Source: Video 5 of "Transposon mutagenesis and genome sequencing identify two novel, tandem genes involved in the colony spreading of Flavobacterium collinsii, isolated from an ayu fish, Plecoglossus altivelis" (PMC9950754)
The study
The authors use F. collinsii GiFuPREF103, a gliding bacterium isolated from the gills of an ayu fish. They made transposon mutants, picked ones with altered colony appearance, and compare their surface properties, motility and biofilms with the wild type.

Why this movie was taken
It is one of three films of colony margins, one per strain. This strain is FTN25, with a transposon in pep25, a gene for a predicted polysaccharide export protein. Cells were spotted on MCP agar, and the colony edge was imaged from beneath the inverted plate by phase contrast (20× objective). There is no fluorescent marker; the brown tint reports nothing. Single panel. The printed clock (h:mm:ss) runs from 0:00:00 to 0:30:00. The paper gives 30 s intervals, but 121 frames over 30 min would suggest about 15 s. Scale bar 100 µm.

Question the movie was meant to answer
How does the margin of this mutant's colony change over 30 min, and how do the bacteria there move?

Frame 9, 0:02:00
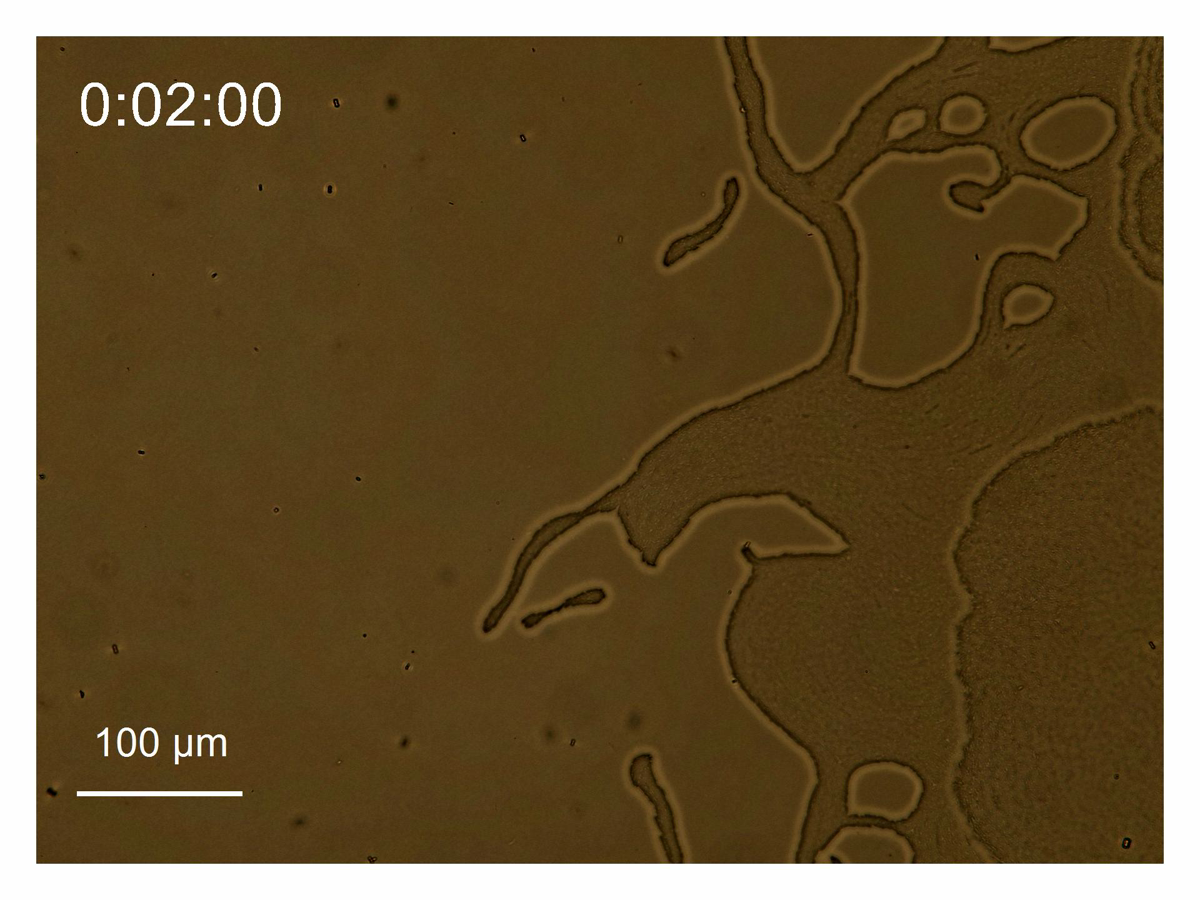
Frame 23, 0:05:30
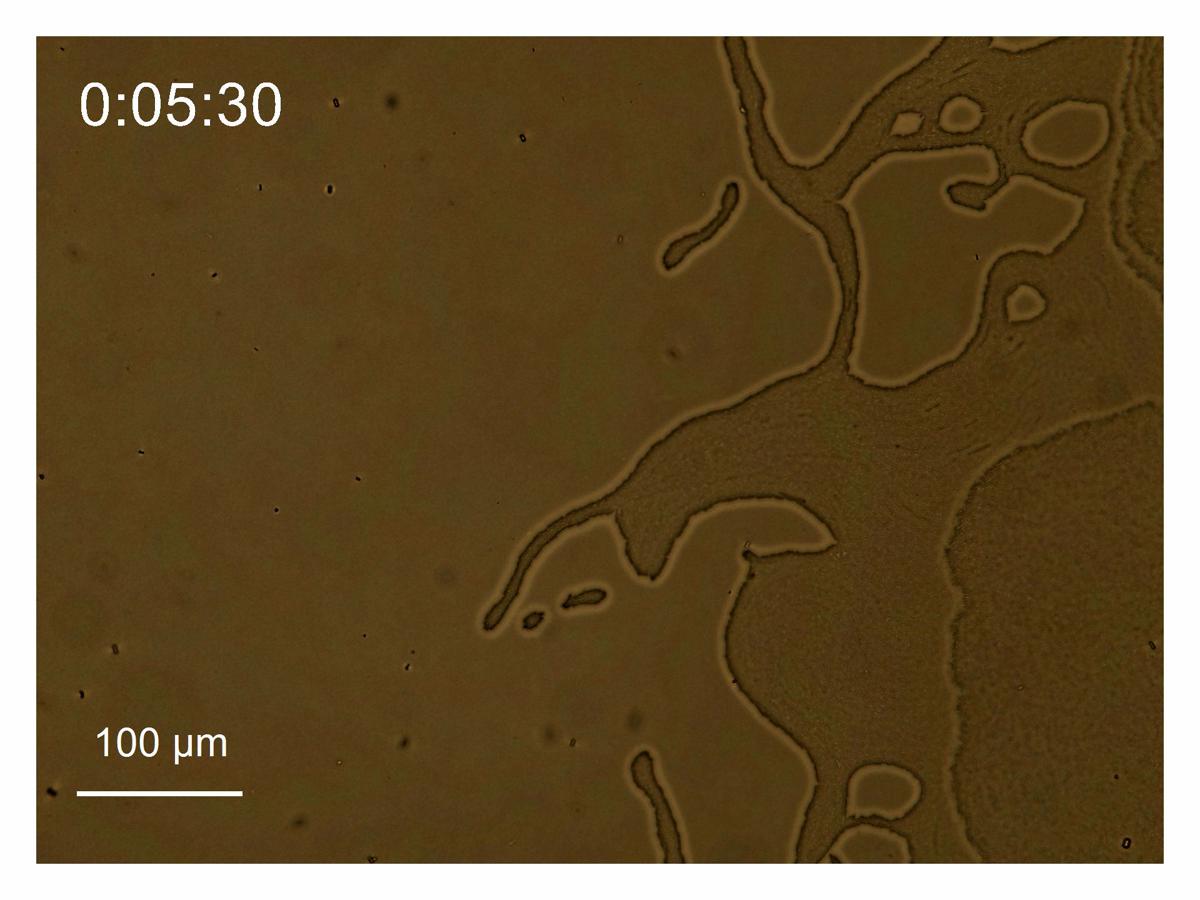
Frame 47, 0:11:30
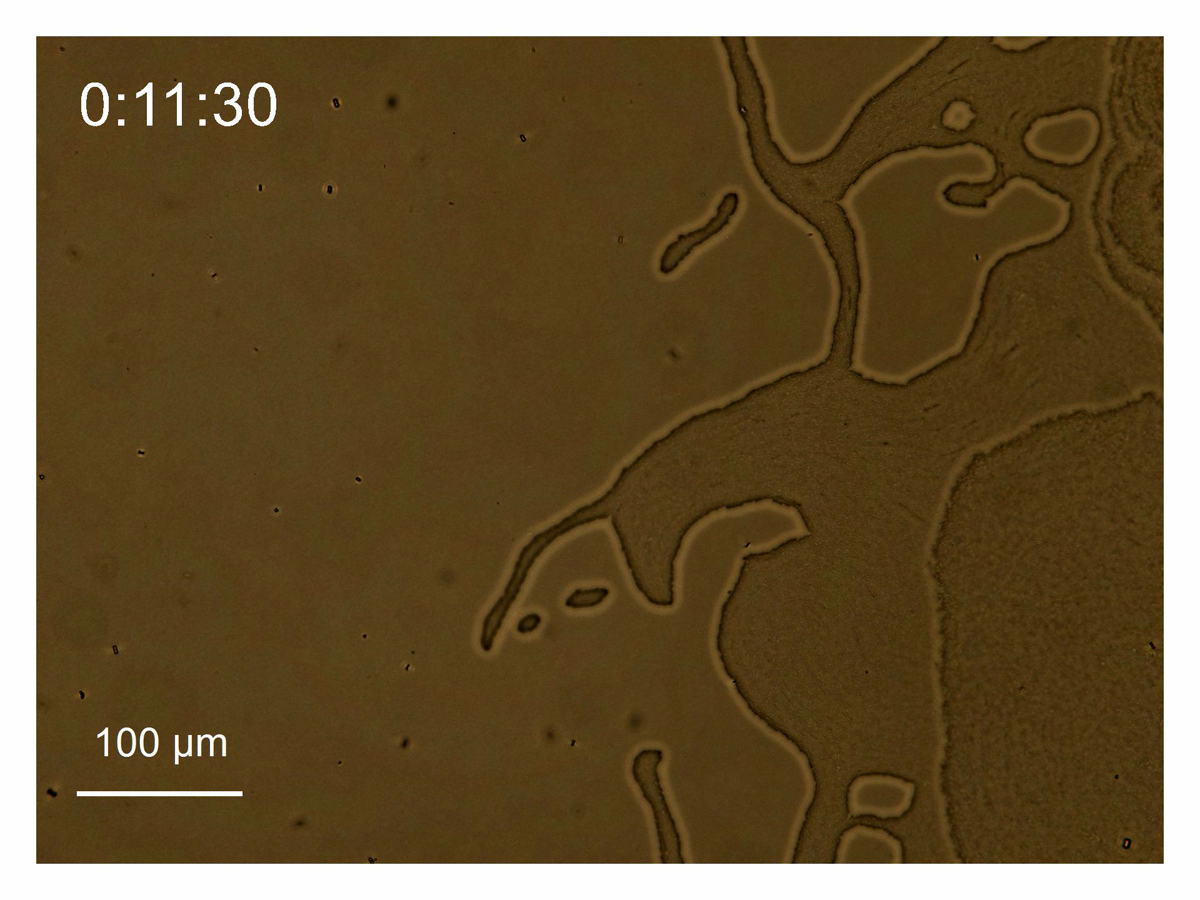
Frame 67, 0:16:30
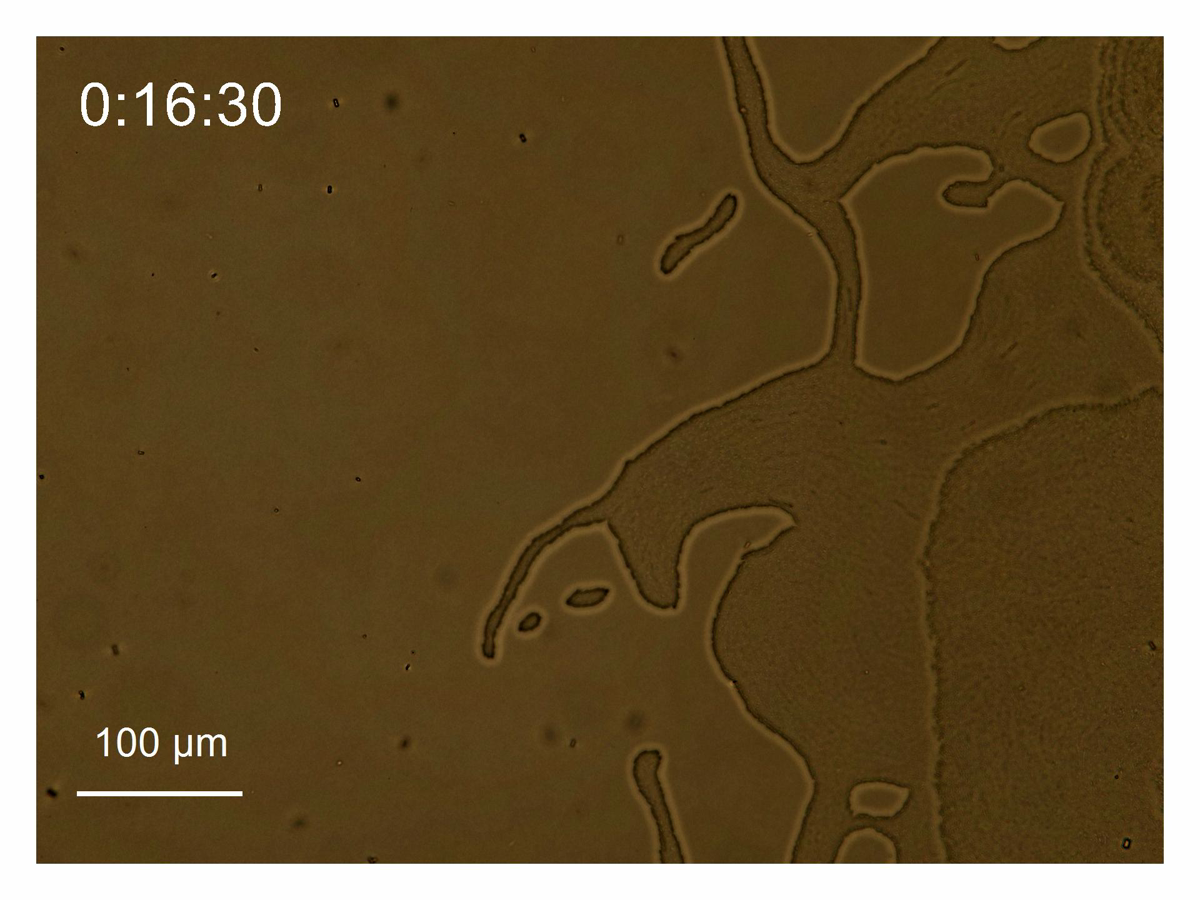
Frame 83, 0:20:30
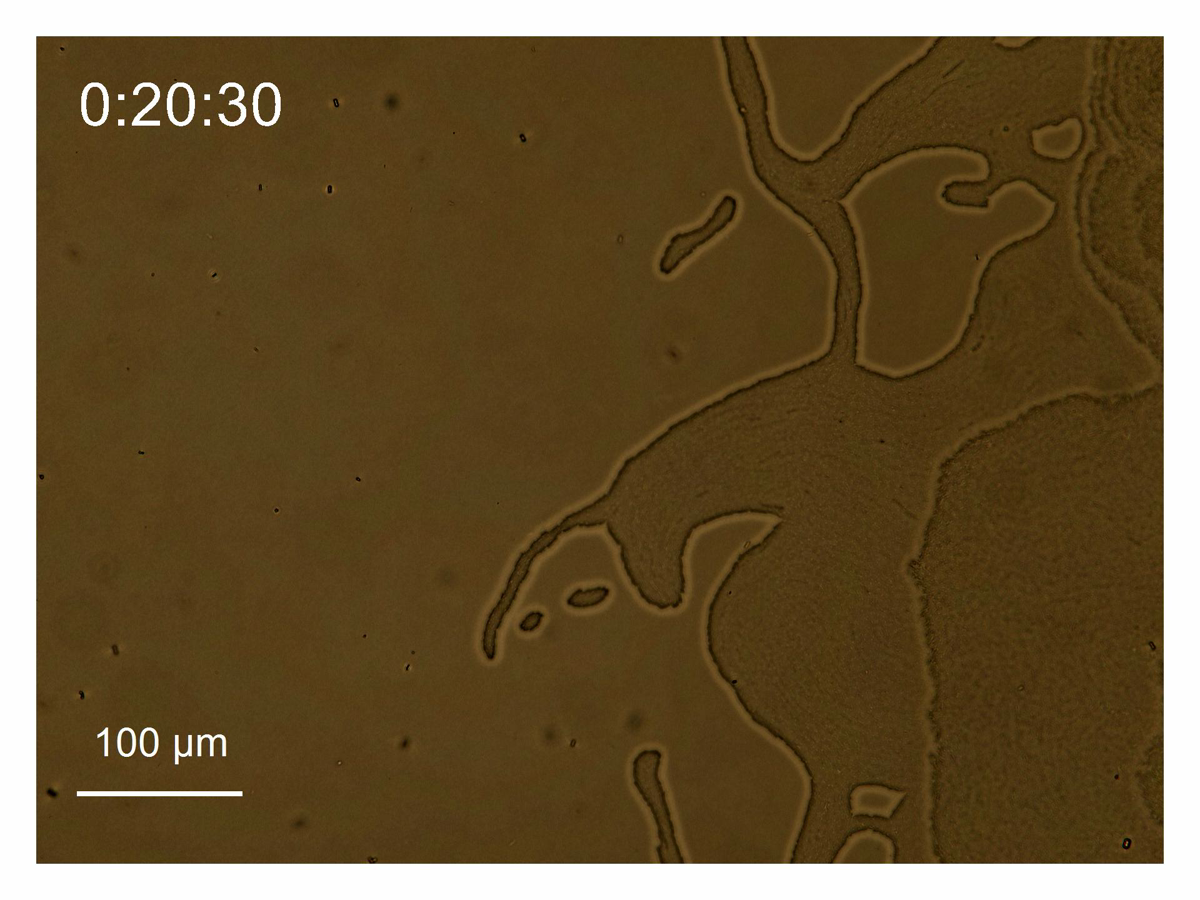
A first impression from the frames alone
The upper cell layer keeps its pace after the basal film and the tips stall. Seen: the inner mass's edge creeps over the sheet at about 0.02 µm/s for the whole film. The stream in the sheet falls severalfold after about 0:11:30, and the spur and arm tips stop by about 0:16:30. A general decline in motility, energy or temperature should slow both. Inference: the two layers are mechanically decoupled. Cells on an existing film may meet a wetter, polysaccharide-covered surface, while cells on bare agar meet adhesion or drying. Growth pushing the upper layer alone is an equally open explanation. The margin of this export mutant could then be limited by the agar boundary and not by its motor.

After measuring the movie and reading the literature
Thick colony layer slows less than thin film
In one film of a mutant bacterial colony, the edge of a thicker region keeps creeping over the thin film for 30 minutes but slows in most places, while the film's streaming falls two- to threefold and three of its protrusions stop, although most of the rest of its margin still advances.

What cannot be tested here comes first: there is no height measurement, no cell label, no growth rate, no change of agar wetness, and no comparable step in the wild-type (S4) or FTN26 (S6) films. All numbers come from one colony.

At the margin of this pep25-mutant colony a thin film of cells lies on the agar, and behind it a thicker region ends in a step. The first reader proposed that the step keeps its pace while the film stalls, so the layers are decoupled and the agar limits the film.

The step does keep moving, 33 µm in all. But its speed falls from 25 to 16 nm/s (ratio 0.62, interval 0.48-0.78). It is slower late in 8 of 11 blocks; 3 keep pace. A second thick front, at upper right, is steady after 10 min, yet 13 of 13 rows are slightly slower late than early (median ratio 0.86). The film's stream falls more, two- to threefold. So the thick fronts lose less speed than the stream, which is the part of the finding that survives.

The film does not stall as a whole. Three of three protrusion tips stop or nearly stop, which favours the reader. But after 15 min, 15 of 17 usable margin sites still gain agar, and 5 of 6 sites on the broad lobe are faster than before. The sites were hand-chosen and share margins, and several others slow. Contact with agar alone is therefore not what stops film cells; local pinning of tips remains possible.

What moves with the step? In 6 of 6 time windows it runs 1.7-2.2 times faster than texture 21 µm behind it, and texture slows further back. A synthetic shift was recovered correctly. This fits a thickening or crowding front, perhaps fed by growth. Against that, texture behind the step is faster than texture ahead in 6 of 6 windows, by 1.8-5.8 nm/s, so some sliding is possible, and from beneath, an upper layer over slow basal cells would look alike. The mechanism is inference.

Drift and focus are too small to explain the motion.

In the passages, figures 2 and 4 and supplement keywords I read, the source paper reports slow dendritic spreading only. Piled-up and layered F. johnsoniae colony edges are known from fixed sections (PMC7918930), as is motility-driven layer formation in Myxococcus. What is added is a modest set of speeds from one film; decoupling is not shown.

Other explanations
1. Partly decoupled upper layer sliding on the film (the reader's inference), about 0.2. For: texture 21 µm behind the step is 1.8-5.8 nm/s faster than 21 µm ahead in 6 of 6 windows; the upper-right front is steady after 10 min. Against: the step slows in 8 of 11 blocks; the excess is small beside the step's own 13-26 nm/s.
2. Growth as the main driver, about 0.35 (overlaps the best account). For: steady front near 20 nm/s and outward velocity gradient in 6 of 6 windows, 0.8-1.7e-4 per s, equal to doubling in about 70-140 min if one-dimensional; the slower end is plausible. Against: a change within 10 min is fast for growth. No growth rate is available.
3. General decline (drying, light, temperature, energy) as sole cause, about 0.1-0.15. For: stream, 3 tips, both thick fronts and several margin sites slow; normalised frame change also drifts down in S5 and S6. Against: 5 of 6 lobe sites and some others speed up.
4. Agar adhesion or drying limits the film generally, below 0.1; local pinning of tips remains possible. For: 3 of 3 tips stop. Against: 15 of 17 sites still gain agar.
5. Drift or focus artefact, below 0.05.

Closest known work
Nearest: PMC7918930 (opened, passages): F. johnsoniae colony sections show cell pile-up at the advancing top and layered ΔsprB colonies. Same: stacked layers at a Flavobacterium colony edge. Differs: fixed sections, no speeds of a layer against the film. What is left as new is only the measured step, stream and margin speeds in one live film.
PMC7807042 (opened, passages): growth-dependent then gliding-dependent spreading, upper-surface windmill structures moving outward; no thick step compared with film margin.
PMC11754464 (opened, passages): M. xanthus second layers form by motile influx without growth; layer nucleation, not a long front.
PMC11135144 (opened, passages): strong coupling between layers in multilayered swarms; rapid swarming, different system.
PMC5879114 (opened, passages): F. columnare monolayer at spreading edges; no layer comparison.
PMC11773418 (opened, passages): Capnocytophaga gliding swarm patterns with image velocimetry; no layer comparison found.
PMC6411370 (abstract only): mechanical limits in growing non-motile E. coli colonies.
PMC8223929 could not be opened.

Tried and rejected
Dust registration as drift test: dust is fixed to the optics. Independent row-by-row edge tracking: jumped to false edges; replaced by a continuous path, whose lower lobe end (y 730-758) is unreliable and unused. Integer PIV at 30 s: quantised to zero; replaced by subpixel longer-lag PIV with fixed-pattern removal. Structure-tensor speeds show the same ordering around the step but may be biased low. Spur tip by components failed after 5 min; kymograph used. Arm-tip line in a check lost its edge; a check used. My first statement that the upper-right front keeps its pace was narrowed: 13 of 13 rows are slightly slower late. My first doubling estimate of 70-90 min was widened to 70-140. S6 kymographs gave no clean step.

